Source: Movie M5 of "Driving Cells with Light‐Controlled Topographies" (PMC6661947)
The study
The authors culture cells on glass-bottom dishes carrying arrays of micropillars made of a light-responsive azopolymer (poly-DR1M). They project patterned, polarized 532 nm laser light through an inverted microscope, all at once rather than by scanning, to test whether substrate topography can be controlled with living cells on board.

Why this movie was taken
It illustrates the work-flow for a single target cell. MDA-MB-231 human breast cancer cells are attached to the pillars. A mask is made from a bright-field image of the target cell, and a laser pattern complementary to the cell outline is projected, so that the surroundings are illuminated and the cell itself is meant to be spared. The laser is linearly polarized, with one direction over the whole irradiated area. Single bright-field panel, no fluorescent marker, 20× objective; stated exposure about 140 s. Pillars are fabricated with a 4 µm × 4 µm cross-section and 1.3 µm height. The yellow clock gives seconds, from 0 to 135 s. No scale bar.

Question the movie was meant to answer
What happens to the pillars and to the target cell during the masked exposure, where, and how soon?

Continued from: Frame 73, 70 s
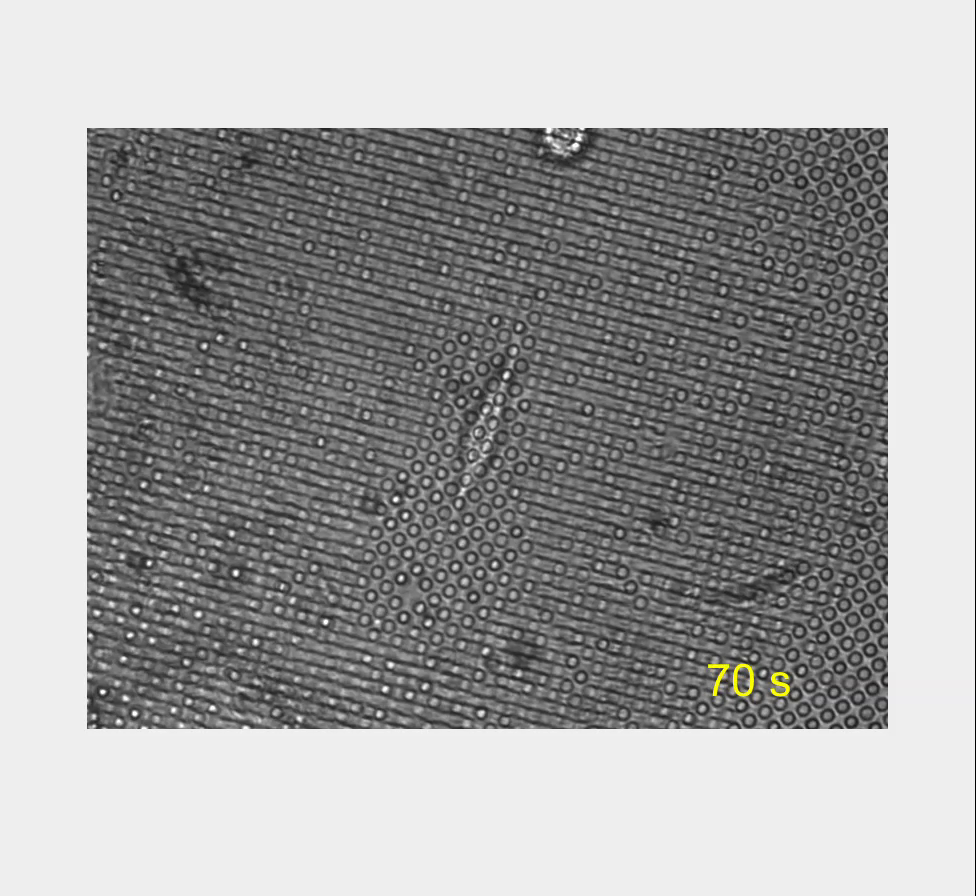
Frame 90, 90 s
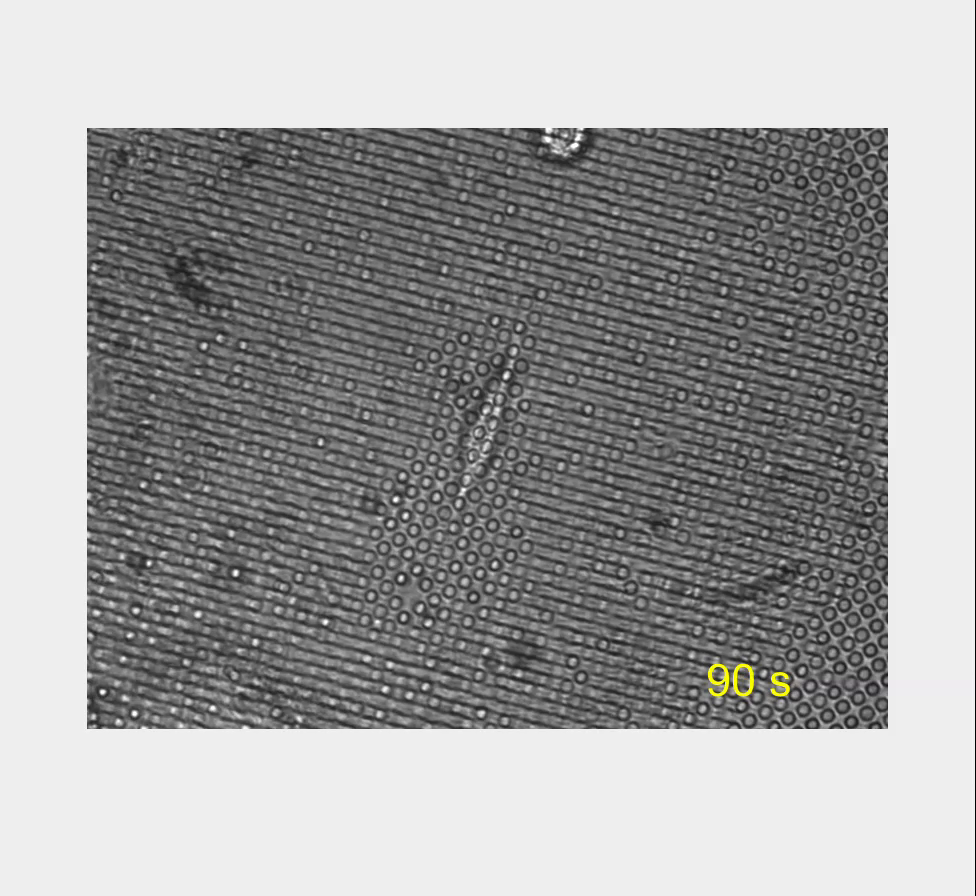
The azopolymer is still flowing, but the strongly exposed area has little left to convert: from 70 to 90 s the share of exposed pillars that are clearly stretched rises from about 85% to 94%. The ridges mostly gain continuity, chiefly left of the cell. Once pillars have merged along the polarization axis, the remaining relief probably gives the light less material to move and fewer gaps to close.

More than half of the stragglers within the rows have yielded in these 20 s, so delay still describes them better than unresponsiveness. The far-right front also keeps advancing: in the band where pillars were about half converted at 70 s, roughly two thirds are now stretched, while the outermost pillars mostly stay round. Weak light slowly accumulating dose explains this well.

The spared zone keeps its general shape but is being nibbled at its margin, and pillars beyond the lower tip show the first slight stretching along the row axis. Light scattered or leaking past the mask is a likely cause. The spindle keeps its outline and both tips over round pillars, so the target shows no acute retraction next to a reshaped surface. The upper-edge cell has slid to about a third of a pillar spacing from its start. Adhesions and health remain untested in both cells.

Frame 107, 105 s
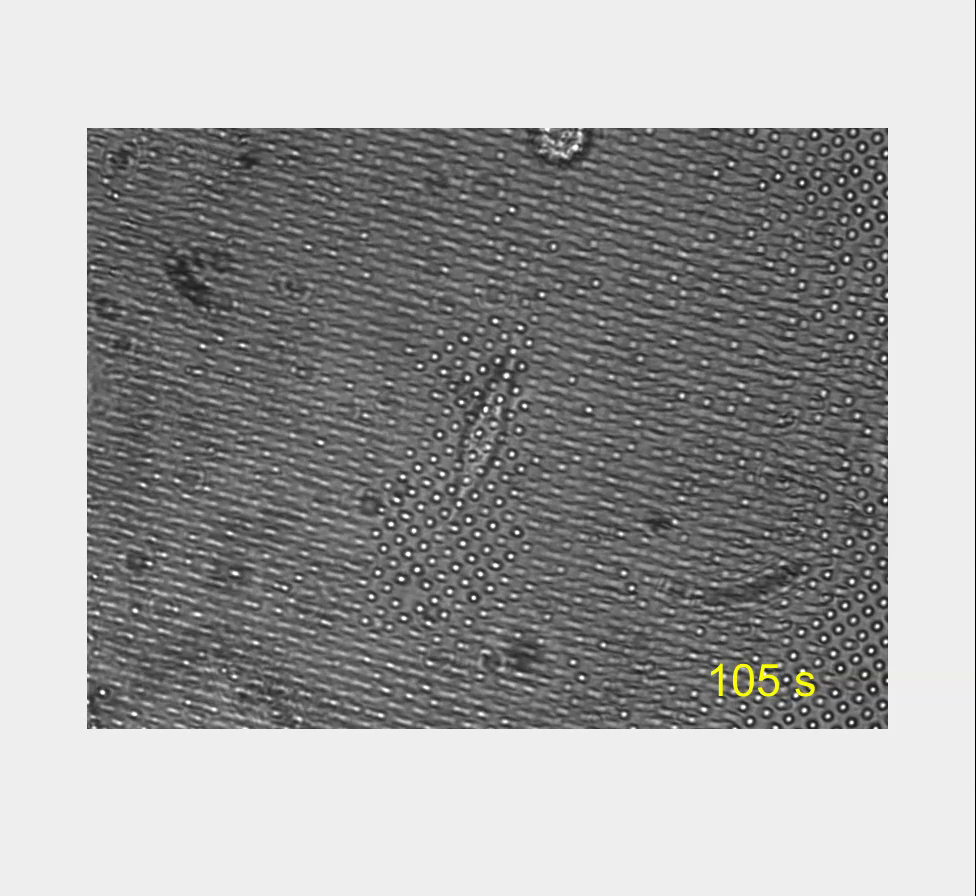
The azopolymer keeps creeping from 90 to about 97 s, with a few more stragglers and margin pillars of the spared zone stretching, while the target cell stays in place. The abrupt new look that follows is a focus shift, because shielded pillars, the weakly lit pillars at the far right and both cells all change contrast together within a few seconds. Polymer flow would be gradual and confined to the illuminated area.

The new focal plane still gives useful information about the reshaped relief. The rows now appear as short, slightly wavy bars at roughly the original pillar spacing, so the ridges may not be uniform: each pillar may keep a distinct crest, joined to its neighbours by lower or thinner bridges. Spared pillars show single bright centres, confirming that their shape differs from the exposed ones. Many of those centres are slightly oval along the row axis, most clearly beyond the lower tip, whereas pillars at the outermost far right are rounder in the same focal plane. Weak stray light has therefore probably reached the shielded pillars.

The spindle looks broader and dark-edged, but this came with the refocus, so it is not evidence of spreading. Its tips remain over the same pillars, with no visible retraction.

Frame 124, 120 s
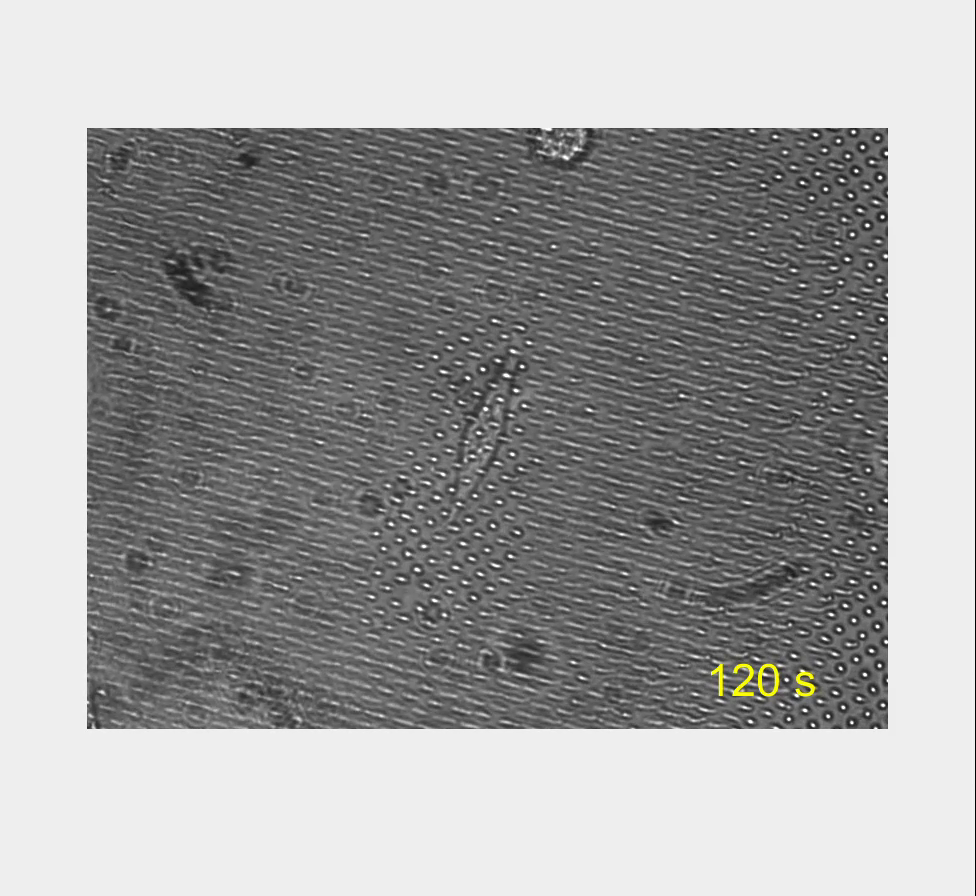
The azopolymer changes only slowly from 105 to 120 s; the striking conversion of round pillars into bars is mostly focus. Around 115 s many stragglers, shielded pillars and far-right pillars all turn into bars together, a few seconds later they look round again, and by 120 s they are barred once more. Real transport would not reverse. In the moments when the focus resembles that at 105 s, nearly the same pillars are still round and the far-right front has advanced only a little.

The sharper plane nevertheless shows where pillars have already been stretched. Most shielded pillars look like short ovals along the row axis, including those beside and under the spindle, while some pillars in the outermost far-right corner stay round in the same image. Stray light from scatter or imperfect mask contrast probably caused this mild deformation, so protection is partial, but the frames do not show that it arose in this interval.

The spindle's sharper edge also reflects focus. Both tips hold their positions, so there is no visible retraction, and the target tolerates slight deformation of the pillars it stands on, at least over this short time.

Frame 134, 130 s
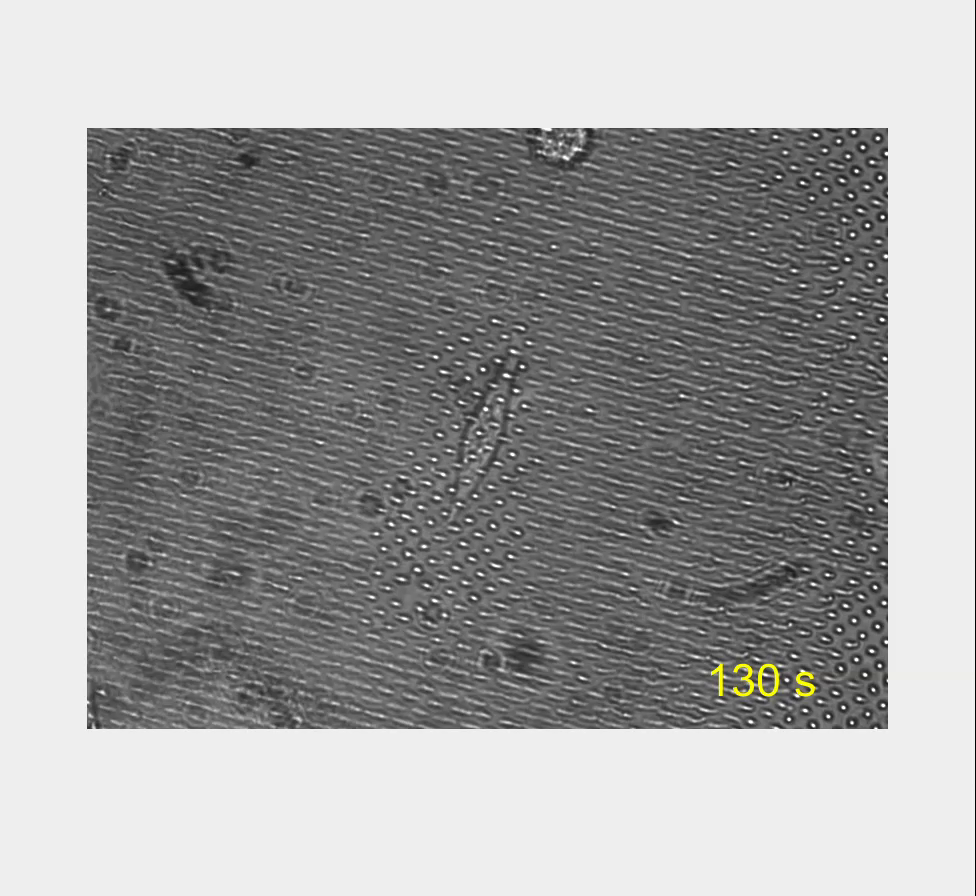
The azopolymer and the target cell show almost no further change from 120 to 130 s. Focus now looks steady, so this comparison is cleaner than the last. The exposed rows keep the same short, linked bars, a few compact pillars persist among them, and the far-right front stays put. Transport has probably slowed as the relief changed and gaps closed, though ten seconds is too short to rule out slow dose accumulation.

The shielded pillars stay separate and oval along the row axis, with only a marginal further increase in stretching. Any stray-light flow is therefore slow, and most of this deformation was already present when the focus settled.

The spindle keeps its outline, and both tips stay over the same pillars, so the cell shows no acute retraction beside a remodelled surface. Because its own footing is largely spared, this shows short-term tolerance of nearby reshaping, but not how its adhesions would respond to the ridges or whether it stays healthy later.

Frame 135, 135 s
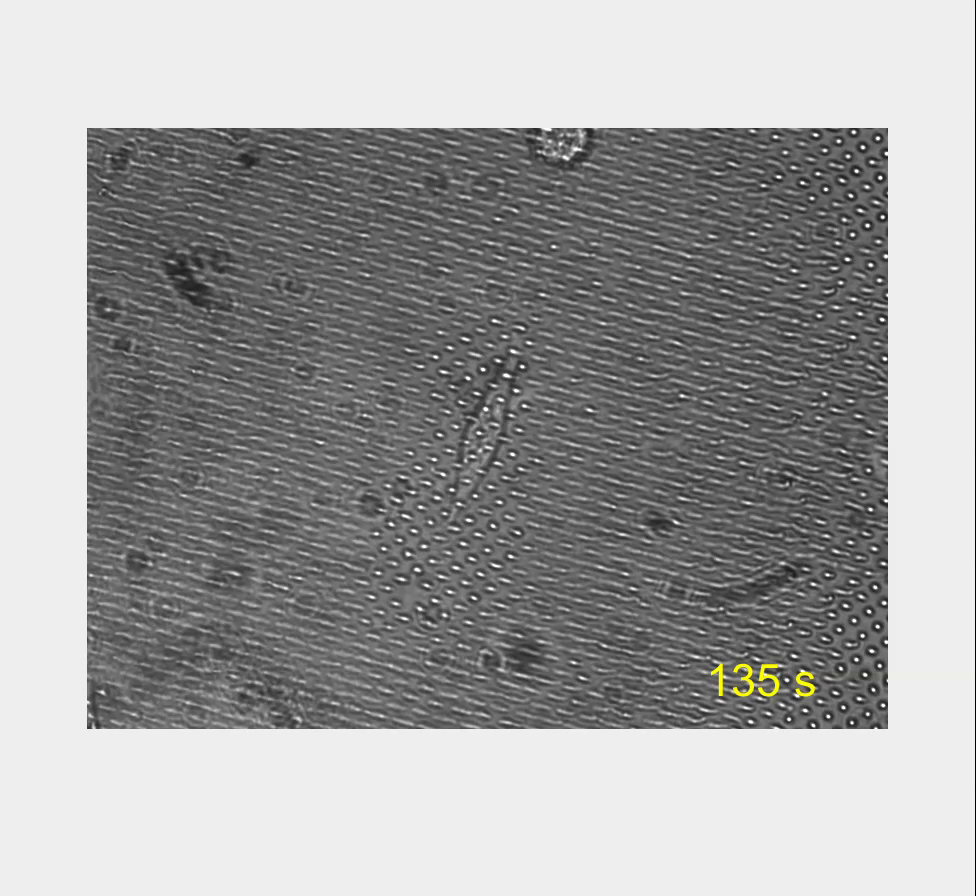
The azopolymer and the target cell do not visibly change between 130 and 135 s. The exposed rows keep the same linked bars, and the far-right front has not moved. Material transport is therefore too slow to see over five seconds, or the exposure has ended; the frames cannot tell which.

The shielded pillars remain separate but oval along the row axis, while several pillars in the outermost far-right corner are round in the same steady focus. Weak stray light under the mask is therefore the better explanation, although a tilted focal plane could contribute.

The spindle keeps its outline and both tip positions. Over the whole exposure, the first exposed pillars began to deform by about 20 s, half were clearly stretched by just under 50 s and over 90% by 90 s, without acute retraction of the target. The unmasked cell at the upper edge did shift, by about a third of a pillar spacing, while the pillars around it were reshaping. The target's viability, and its adhesions' response to ridges, remain untested.

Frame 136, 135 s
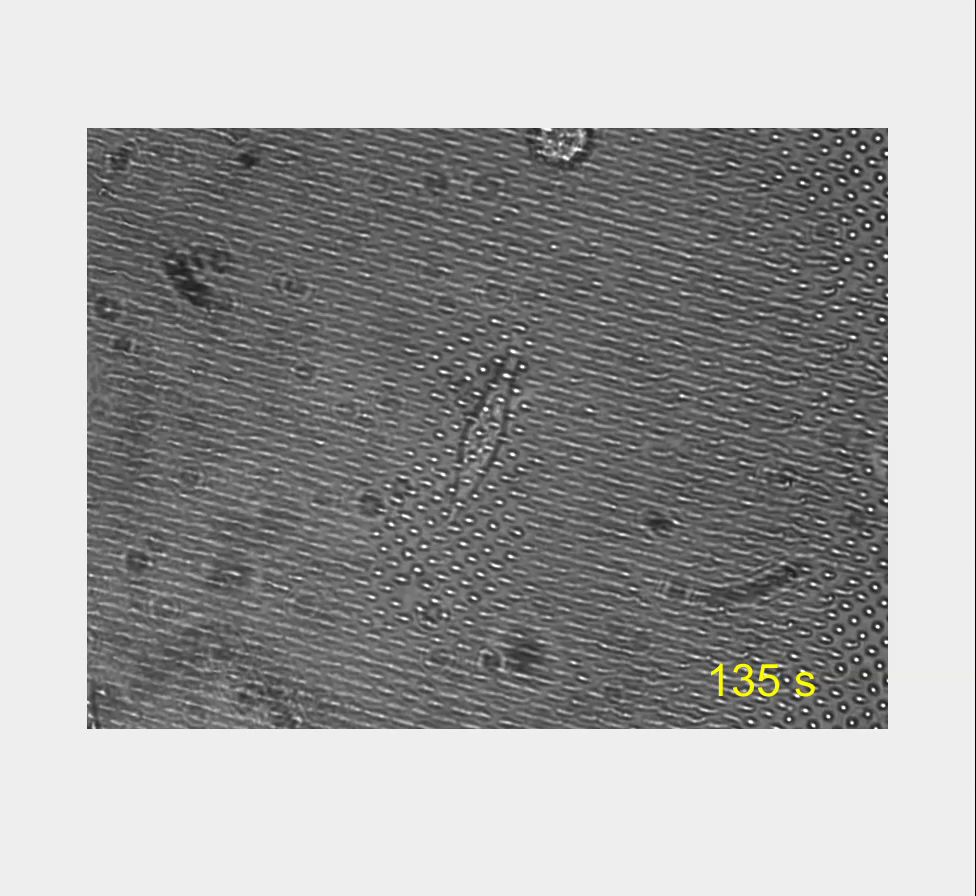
Neither the azopolymer nor the target cell changes here. The clock still reads 135 s, and the linked bars, the oval shielded pillars, the round pillars in the far-right corner and both cells all look the same as before. Images are about a second apart, so even if this is a new exposure and not a repeat, it is too short an interval to show that polymer flow has stopped or that the cell has stayed stable for longer.

The end state still answers the movie's question in part. The exposed pillars have been drawn into rows along one axis, while those under and around the spindle remain separate, so the mask limited reshaping locally, though its protection was probably incomplete. The spindle keeps its outline, with both tips over the same pillars, which argues against acute detachment or retraction. Its adhesions, viability and any later response to the new ridges would need longer imaging or specific markers.

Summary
The azopolymer pillars act as a light-driven floor beneath living MDA-MB-231 cells. In other work, linearly polarized light stretches azopolymer pillars along the polarization axis (PMC4987756), and the one-directional stretching here fits this. The first scattered exposed pillars begin to streak by about 20 s. Roughly a quarter are strongly stretched by 35 to 40 s, nearly two thirds by 55 s and over 90% by 90 s, joining into rows. Stragglers and the weakly lit far-right front convert more slowly but steadily through this time. Focus shifts from about 100 to 120 s repeatedly turn round-looking pillars into bars and back, so apparent late conversions then are mostly optical. The new planes suggest linked pillars with separate crests, not uniform ridges. Pillars under and around the target stay separate but become slightly oval, probably from weak stray light that was already acting before the refocus. The target stays elongated and in place. An unmasked, rounder cell at the upper edge slides about a third of a pillar spacing while the pillars around it reshape.

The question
The movie answers this clearly for the pillars and partly for the cell. Exposed pillars elongate along one axis, first by about 20 s, at many sites by 25 to 30 s, and most are joined into rows by 55 s. The shielded island is plain at 55 s and remains at 135 s, although it is wider than the cell, loses pillars at its margin from about 65 s, and its remaining pillars are mildly deformed. Round pillars at the far right probably lie near the beam's edge. The target stays in place without acute rounding or retraction from 0 to 135 s. Its adhesions, viability and later behaviour remain untested, and there is no matched unmasked-target or dark control.

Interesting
First, the rounder cell at the upper edge has no obvious shielded island, and it moves. Both its sides shift together by about a third of a pillar spacing between roughly 25 and 100 s, starting as pillars at its flank turn to bars, while the target does not move. With pillars 4 µm wide this is at least about 1.3 µm in 75 s, or at least 1 µm per minute, above the 0.6 µm per minute median for this line on culture plastic (PMC4049640). The moving polymer may carry it, or it may be losing grip on one side; crawling is not excluded. Confidence is high for the shift and low for the cause, because the cell is cut off by the field. Viability dyes and adhesion markers in masked, unmasked and dark-control cells would test this.

Second, the new rows run nearly across the target's long axis. In other systems, cells often align with ridges, so this cell could later turn or stop at the island's border. The geometry is clear; the response is a guess. Hours of tracking with rotated polarization would test it.

Third, the shielded island reaches well past the lower tip, and refocusing shows a broader cell outline. The mask may cover thin protrusions that the first focal plane hid, or simply have a generous margin. Confidence is high for the island's extent and low for the cause. Membrane labelling, focus stacks and the mask image would separate these.

